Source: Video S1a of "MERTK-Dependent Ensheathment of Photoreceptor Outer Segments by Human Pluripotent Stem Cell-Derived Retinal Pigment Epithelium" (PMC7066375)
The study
The authors grow human retinal pigment epithelium (RPE) from pluripotent stem cells and study how it handles photoreceptor outer segments (POS), and the role of the receptor MERTK.

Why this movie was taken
To follow whole, full-sized POS isolated from pig eyes on living RPE. Wild-type RPE (from H9 human embryonic stem cells) and EX2-RPE (MERTK knockout made by CRISPR/Cas9 in H9), grown on Transwells, were primed with 30% serum for 1 h and given POS for about 2.5 to 3 h before imaging. Green: AF488-labelled POS. Magenta: SiR-actin, labelling actin in the RPE. Apical surface, upright Airyscan confocal, 40x dipping objective. The movie includes wide and zoomed views; the printed clock runs from 0 to 56 minutes and may restart between segments. Scale bar length is not stated for the movie (10 µm in the matching figure).

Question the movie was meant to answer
What happens to whole POS on the RPE surface over about an hour, and does it differ between wild-type and MERTK knockout cells?

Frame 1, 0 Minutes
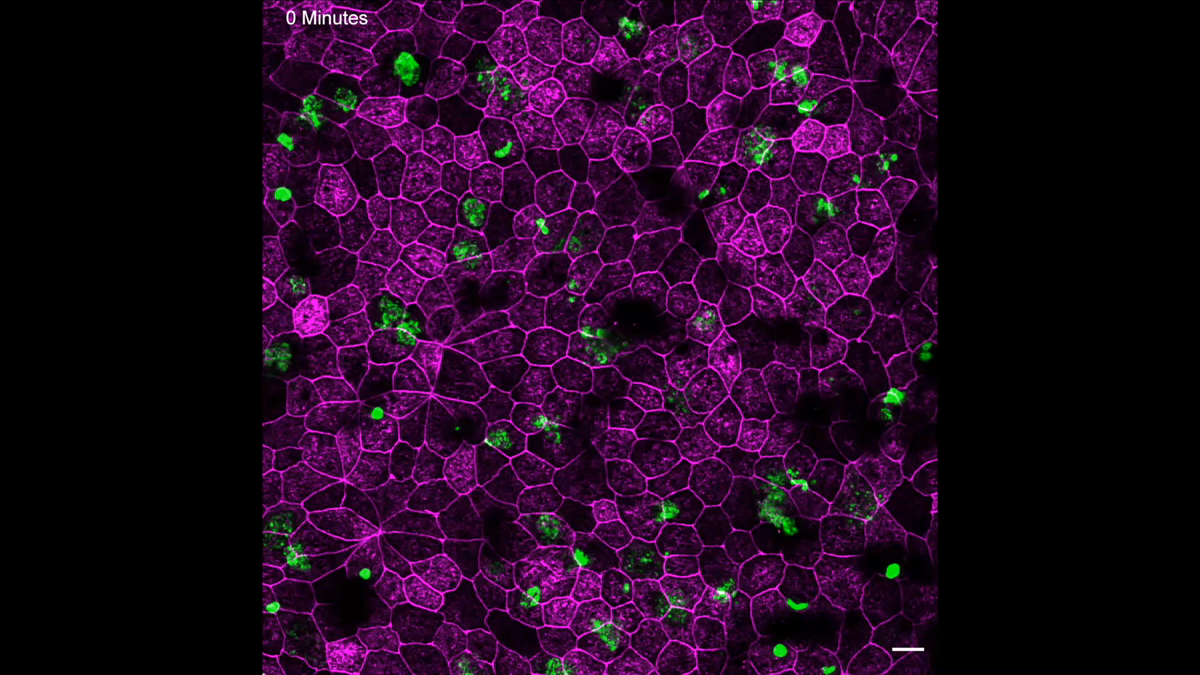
The retinal pigment epithelium is a polarized monolayer whose apical microvilli face the photoreceptors and clear the outer-segment material they shed each day. In other work, integrin αvβ5 tethers POS, while MERTK, bridged to exposed phosphatidylserine by Gas6 or Protein S (which the serum priming probably supplies), triggers the actin remodelling that drives ingestion. Here whole pig POS sit on the cells, so the experiment asks how an epithelial cell handles a particle that is large relative to its own apex, and which steps need MERTK.

The epithelium is intact: SiR-actin outlines continuous junctional belts around polygonal cells, and the speckle inside them is probably microvilli seen end-on. A few elongated cells converge on single points, perhaps where a neighbour was lost. Dark patches may simply lie outside the focal plane.

After about 3 hours, POS load is very uneven, and most cells carry none. Some POS remain compact, bright rods or curved bodies; others are loose clusters of small granules, many lying within one cell's outline. That suggests some POS have already been broken up, though fragments from the preparation could look similar. Actin overlaps a few POS, as expected at contact sites. One optical plane cannot separate bound from ingested material, and this segment's genotype is unconfirmed.

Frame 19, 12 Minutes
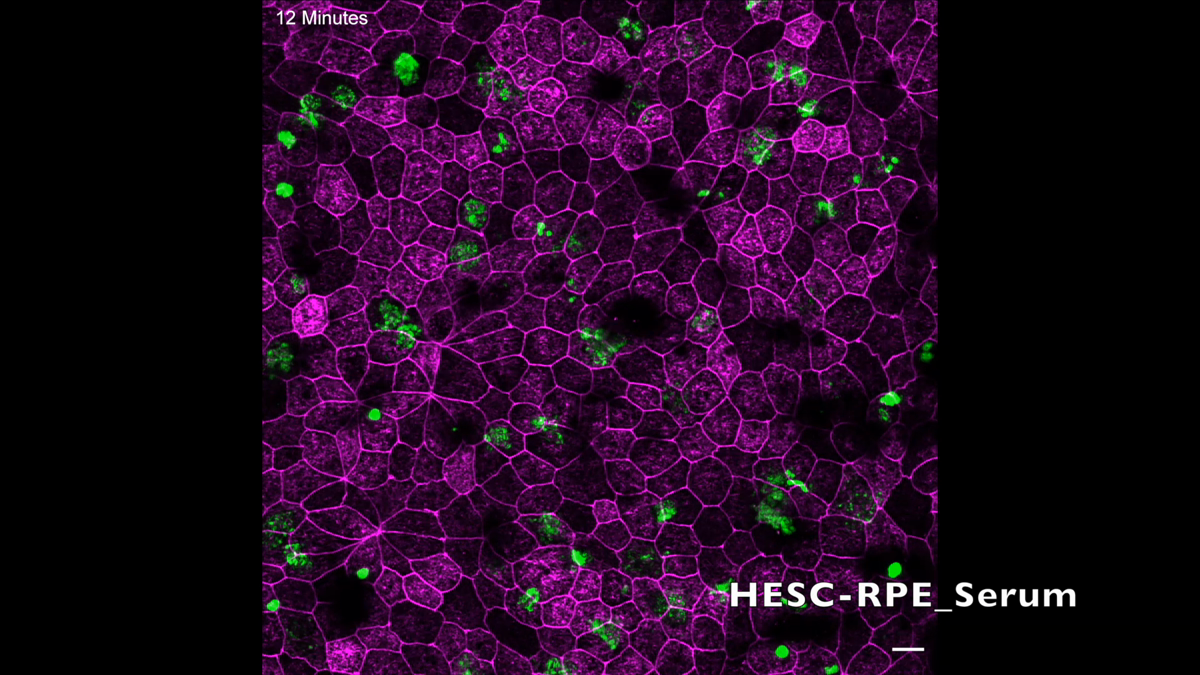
The on-screen label now reads HESC-RPE_Serum, so these are most likely the wild-type, MERTK-bearing cells, which settles the earlier doubt about genotype. Over 12 minutes they rework a minority of their POS. The clearest case is a smooth crescent on one cell in the upper part of the field: it changes outline by 4 to 8 minutes and by 12 is a tight group of smaller pieces, still over the same cell. A second case lies near the centre, where a two-lobed POS sits astride a cell border: by 8 minutes one lobe has come away and lies alone on the apex beneath it. Two POS dividing within minutes suggests the RPE is breaking whole POS into bites, probably by local actin-driven constriction downstream of MERTK, though actin's role cannot be seen at this magnification. A POS tilting partly out of the plane could look similar.

Most granular clusters stay within their host cells and hardly change, as expected for material already held or ingested. Several rounded POS also persist intact, so processing is not synchronous. The junctional belts hold steady, so cells handle POS without disturbing the epithelium.

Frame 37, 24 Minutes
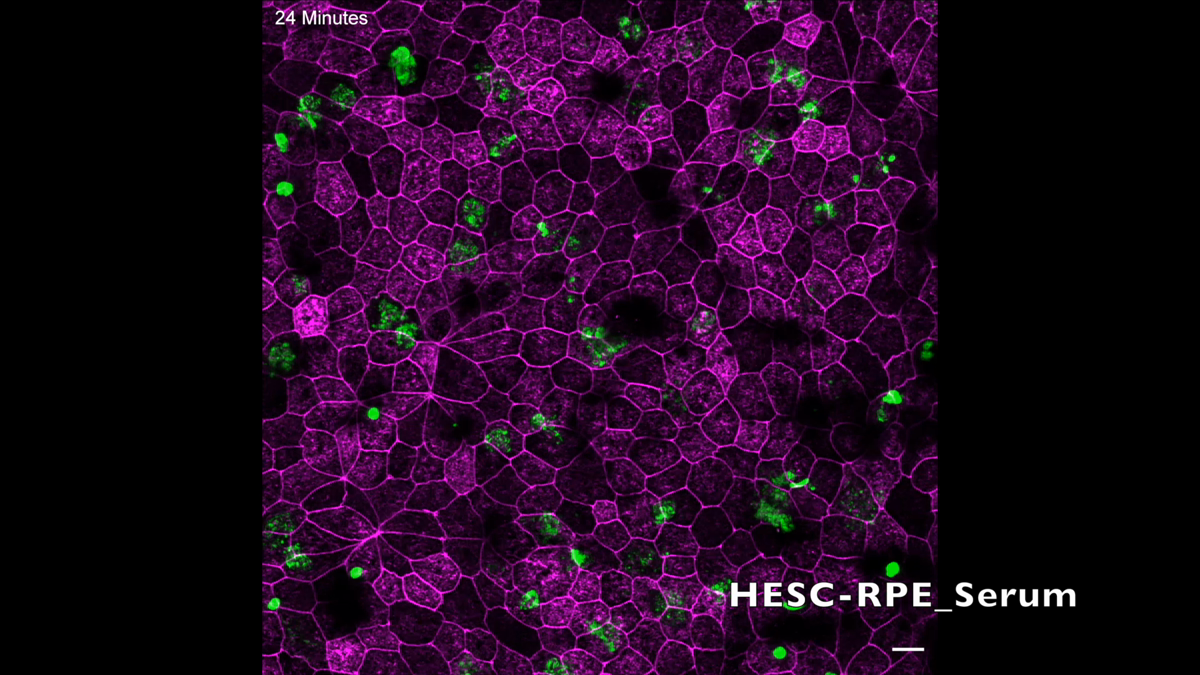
The wild-type RPE keeps working on a few POS while holding the rest in place. In the cell followed earlier, the tight group of pieces turns and spreads by 16 to 20 minutes, and by 24 it forms a slanting row of small granules still within that cell's outline, with compact ends. This supports stepwise fragmentation over simple tilting, because the pieces separate further instead of returning to a smooth crescent. Near the centre, the lobe that had come away is cut finer: it is a short row of bits at 16 minutes and scattered granules by 20, on the same cell's apex. By 24 the body it left has put out a new lobe toward that cell. In the lower right, an elongated POS lying across a junction swings between 12 and 16 minutes, and two small granules stay where its tip had been, so its end may have been bitten off. A small cluster beside a shaded patch loses most of its signal, which could mean internalization, detachment or movement out of the plane.

Such local reshaping probably reflects apical actin pulling on and pinching bound POS, but no actin cup is resolvable here. Granular clusters elsewhere barely change, several rounded POS stay whole, and the junctional belts remain continuous. Engagement therefore differs from one POS to the next, perhaps with how firmly each is bound.

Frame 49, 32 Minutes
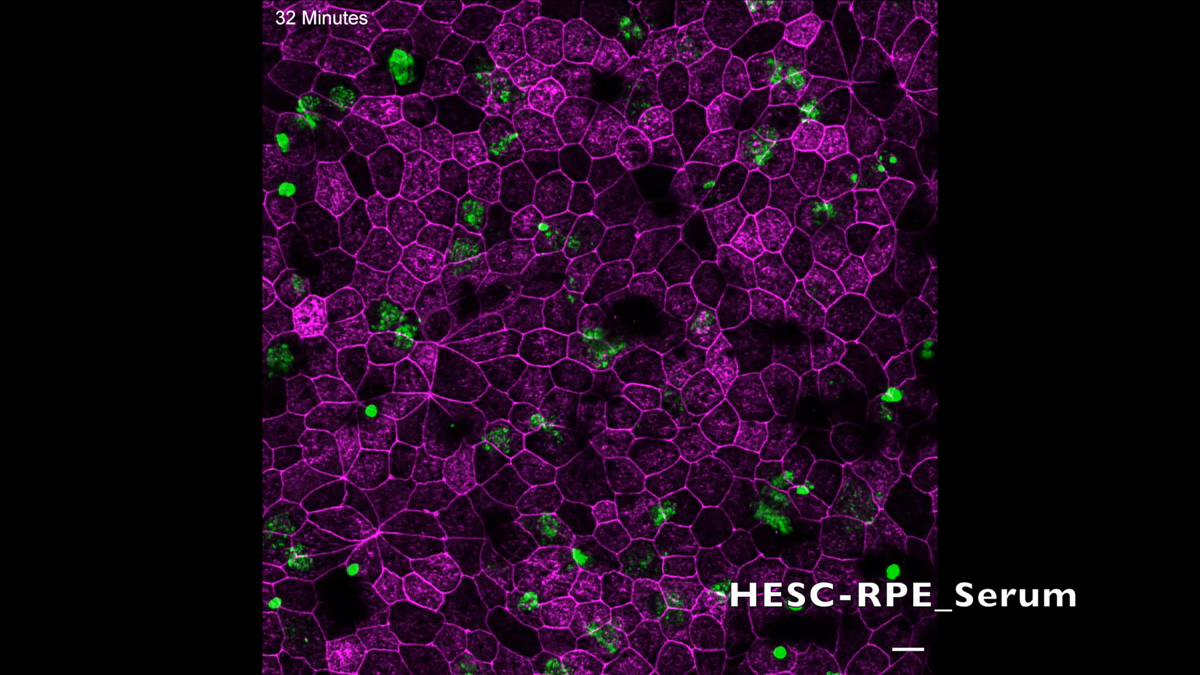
The wild-type RPE goes on dividing individual POS, and one now shows the same step twice. Near the centre, the lobe that had grown toward one cell by 24 minutes comes away by 28 and is a group of granules by 32, about 20 minutes after the first lobe separated, while the body left astride the border becomes rounder and smaller. Such serial budding and dispersal is what nibbling from one end would produce, and a single tilt of the POS would not. In the cell followed earlier, the compact inner end breaks into granules by 28 minutes, leaving a short smooth rod at the cell border, so this POS is still being reduced.

In the lower right part of the epithelium, the elongated POS swings across the junction and looks short and compact at 32 minutes. The granular cluster beside it was there from the start and is not its product, so this is probably rotation toward the optical axis and not division. Several smooth, rounded POS stay whole and shift only slightly, perhaps because they are tethered but not yet engaged for ingestion. Long holding periods with brief reshaping fit piecemeal processing, but uptake itself is not resolved here.

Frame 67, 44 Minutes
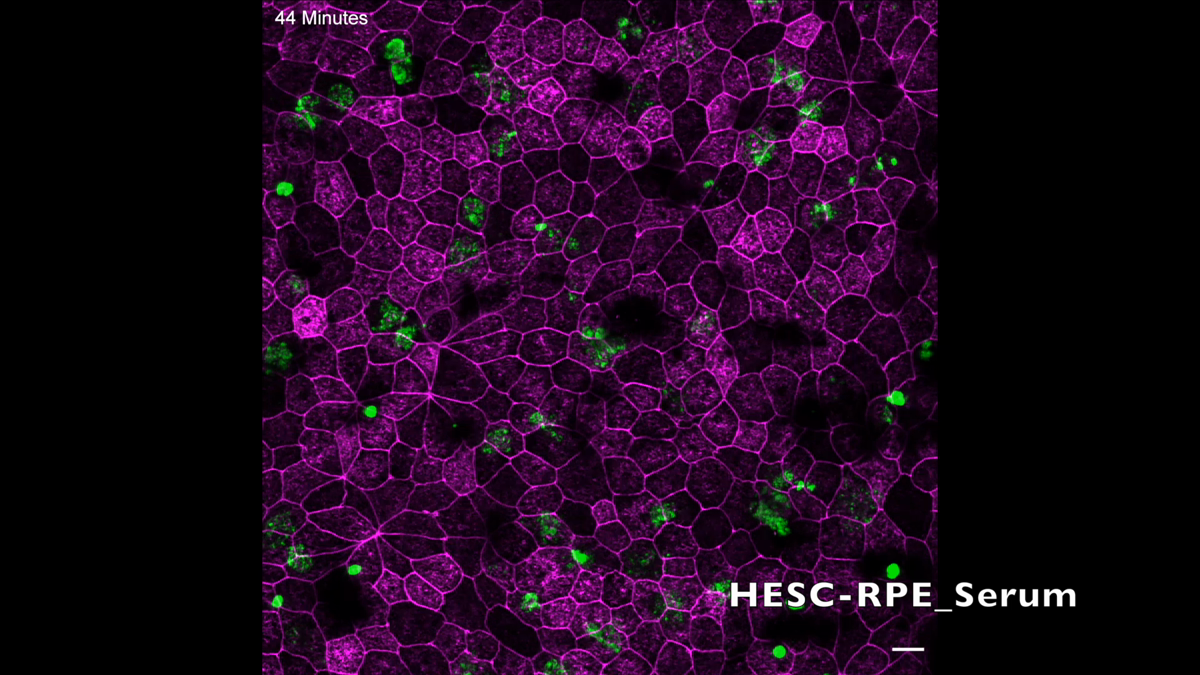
The wild-type RPE still reshapes single POS, and the clearest case now is one of the largest bodies, near the upper left. It already varied in length at 20 to 28 minutes, is a broad mass at 32, and by 36 to 44 is two lobes with a narrow waist. The junctional belt between two cells runs across that waist, so the body lies over both cells, one lobe on each. Separate pulling by the two apices could therefore draw it in two, perhaps along with pinching. The actin line at the waist is the belt itself and is no evidence of a contractile collar, and a clump of two POS rolling apart is also possible.

In the lower right, the POS that had looked compact at 32 minutes is elongated again at 36 and 40, now lying the other way across the junction, so its shortening was a turn. By 44 it is two short bodies on either side of a cell border, which suggests a division. A compact POS near the left edge vanishes between 32 and 36 minutes without leaving granules, which suits detachment or movement out of plane better than gradual ingestion. Most granular clusters and several rounded POS barely change, so engagement remains selective.

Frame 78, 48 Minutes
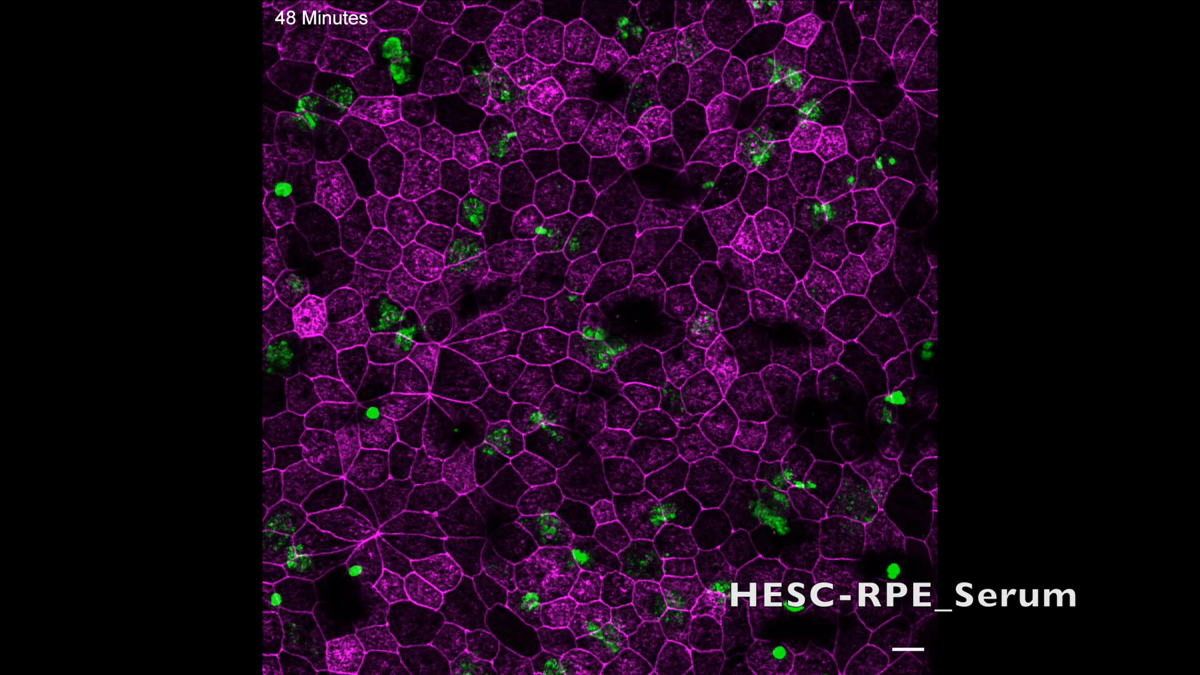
The wild-type RPE changes little over these four minutes, mostly holding the POS material it already has. The exception is the large body astride two cells. Its upper lobe has moved slightly farther from the junctional belt, and fine strands and granules now span the space between lobe and belt, while its lower lobe stays put on the other cell. The two halves are thus nearly parted, but the strands mean the cut is not shown to be complete. Fraying favours the pulling apart of one POS over two smooth POS simply rolling away from each other. In the lower right, the two bodies formed from the elongated POS stay on either side of their border and lie slightly farther apart, which supports their division.

Granular clusters keep their places within their host cells, whereas a few smooth, rounded POS shift slightly, and not all in the same direction, while the junctional belts stay still. That argues against whole-field drift and suggests these POS are loosely tethered above the apex, while granular material is more firmly held or already inside. Their persistence nearly an hour into imaging suggests that binding alone does not ensure prompt processing.

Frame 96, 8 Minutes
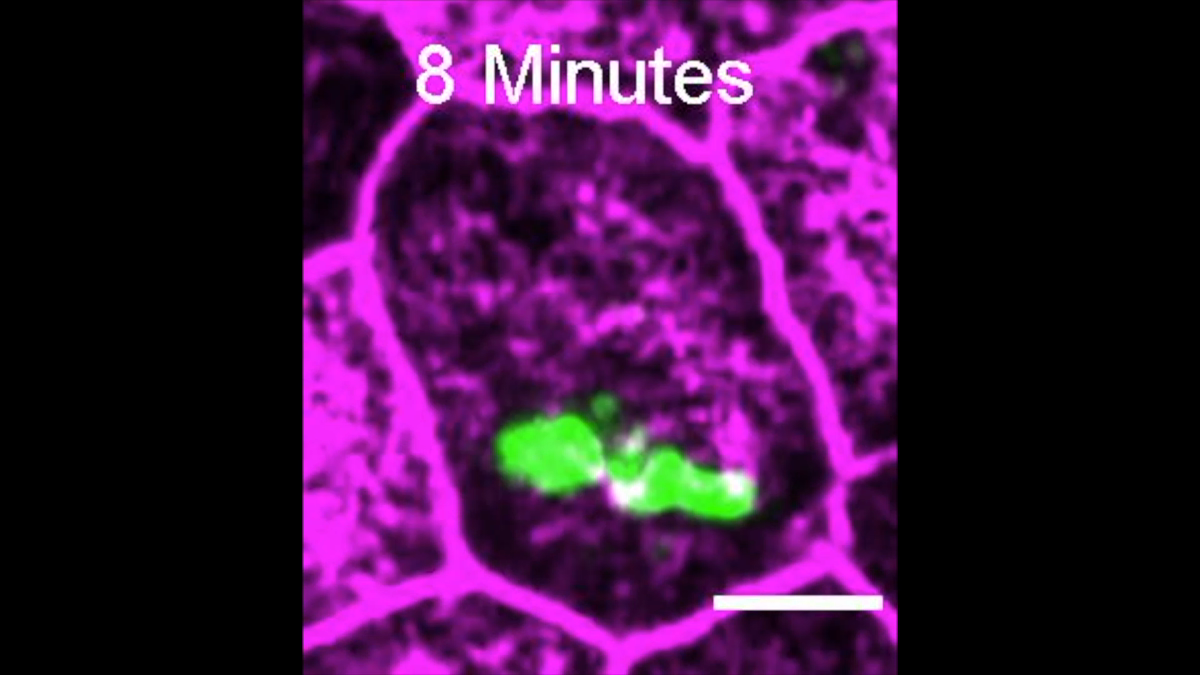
The same wild-type cell that held the crescent is now replayed from the start at higher magnification, so this is a closer look at that POS and not a second example. Its apex breaks up the whole POS within minutes. At 0 the POS is a continuous, shallowly notched curved rod with actin overlapping its middle. By 4 minutes a narrow gap divides it, and the outer piece has a waist of its own with actin lying against its base. By 8 that piece has swung to lie nearly in line with the other, actin at its cut end and far tip is among the densest anywhere on this apex, and small fragments sit beside the gap.

This strengthens the case for actin-driven fragmentation, since actin, unresolved in the wide view, concentrates at the break. Actin is strongest after the gap appears, so it may be forming cups around the new ends as well as cutting. The swing suggests that one end was freed and pulled. A link outside the focal plane remains possible, and ingestion is not shown. The cell's junctional belt stays steady, so the force appears confined to the apex.

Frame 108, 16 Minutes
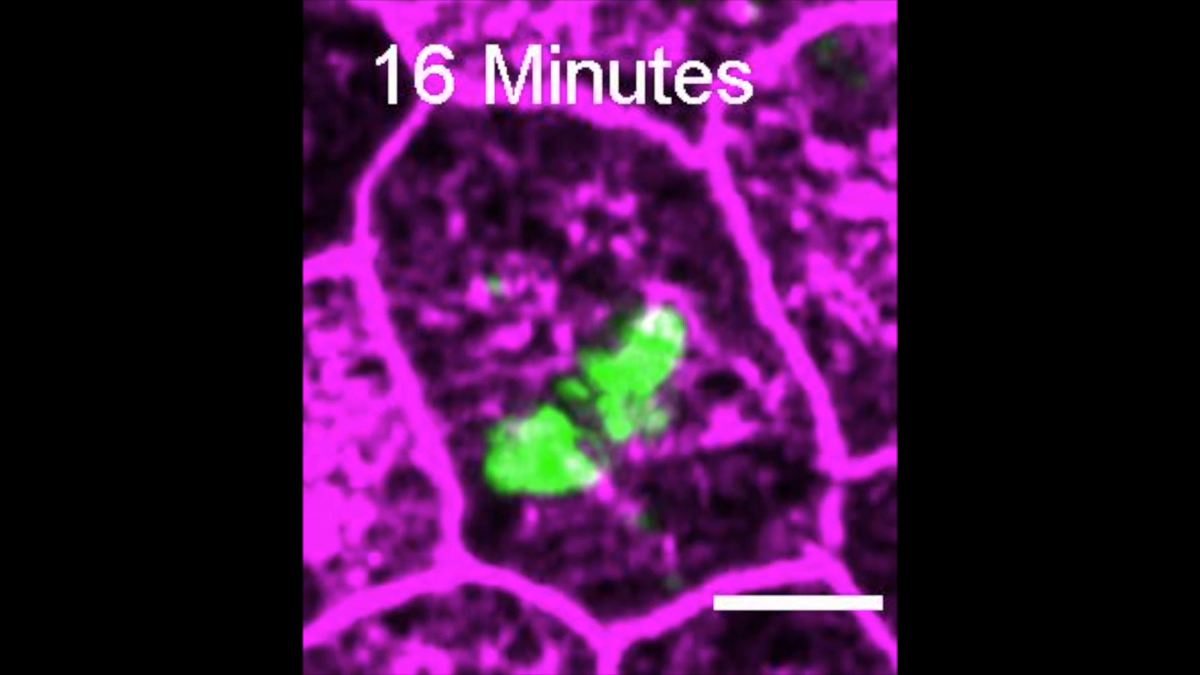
The RPE cell is still handling the broken POS actively, now moving one piece while holding the other nearly in place. By 12 minutes the outer piece has pivoted about the gap toward the cell's centre, with a narrow waist and faint actin overlap there; by 16 it has swung part of the way back, looks shorter and has lost the clear waist. That waist therefore did not lead to a visible cut, and may have relaxed or turned out of plane. The larger piece changes outline but stays put, so it is probably the more firmly gripped.

Small granules collect around the gap and the moving piece's base, which supports continued fragmentation. A small dense actin focus stays near the larger piece's corner beside the gap at 12 and 16 minutes, close to where it stood at 4 and 8, and may be what anchors that piece. Actin on the moving piece is more changeable: it leaves the tip by 12 and by 16 caps it again, with a curved band beside it. A lasting grip on one piece with short-lived grips or a forming phagocytic cup on the other would fit. Four-minute sampling could hide intermediate steps, and enclosure is not shown.

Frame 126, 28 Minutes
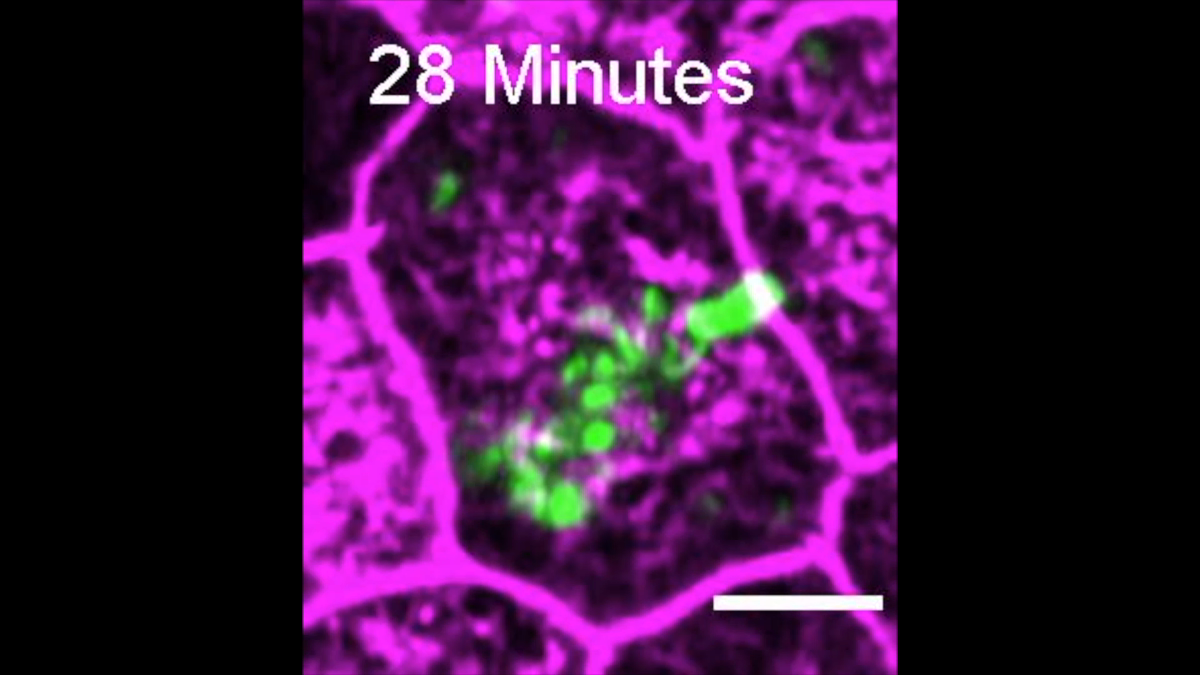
The RPE cell now shreds most of the POS into small pieces, well beyond the single break seen earlier. By 20 minutes the outer piece has moved toward the cell border and its inner end is frayed into streaks interleaved with actin; by 24 it is a short, smooth rod with thin strands still running from its inner end into a trail of granules. The larger piece hollows into a C shape around actin at 24, then becomes a scatter of granules and rounded beads by 28. Actin threaded among the pieces strongly suggests that many apical processes or cups bite in parallel, rather than one ring cutting once. Rounded beads could be newly enclosed phagosomes, but no continuous actin coat or inward movement is resolved.

The surviving rod lies across the junctional belt by 28, so it is probably still outside, riding over the border. The strong actin overlap there is largely the belt itself, not evidence of a cup. The belt stays continuous throughout.

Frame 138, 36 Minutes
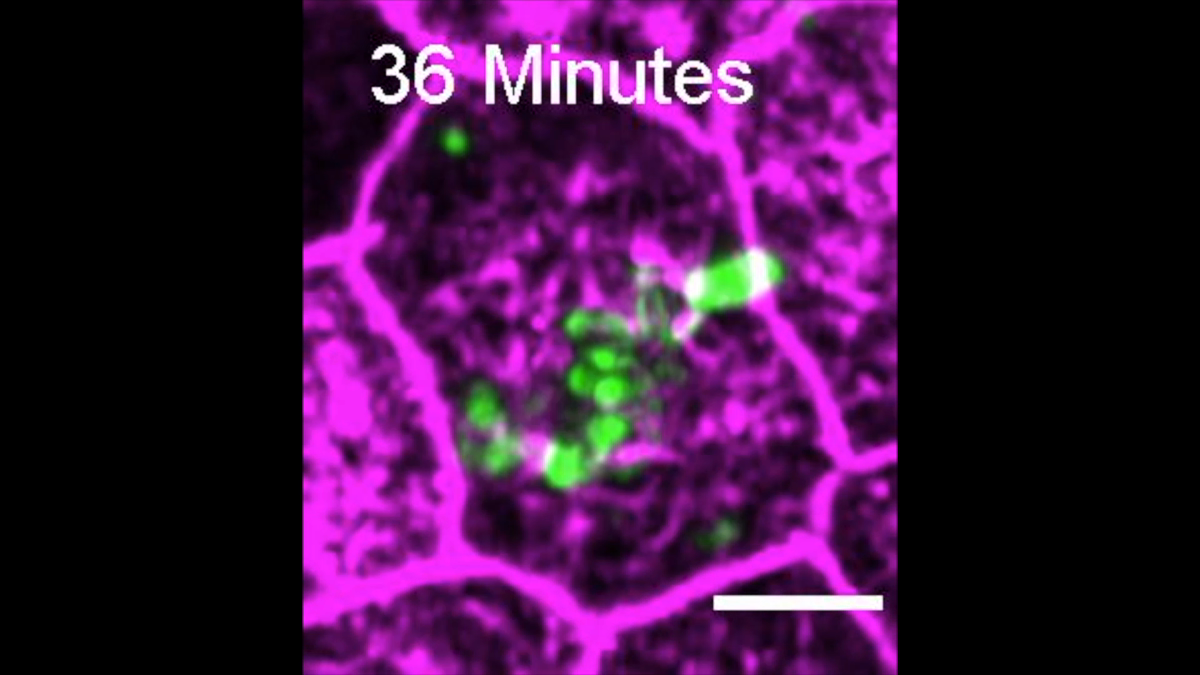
The RPE cell seems to be shifting from shredding the POS to rounding up the pieces, while it takes a new grip on the surviving rod. At 32 minutes thin POS strands fan out from the rod's inner end and the central pieces are irregular. By 36 the strands are fewer and much of the central material is a chain of compact beads, with a small group now separate near the cell's border. Membrane resealing or enclosure into phagosomes could produce this rounding, but neither a complete actin coat nor inward movement is resolved, and the lost strands may have left the focal plane.

The rod still straddles the junctional belt, but by 36 actin overlaps its inner end, well away from the belt. That points to a local actin grip or early cup. Thin looping strands at that end suggest the rod may still be linked to the fragments. Such a link could hold the rod at the border.

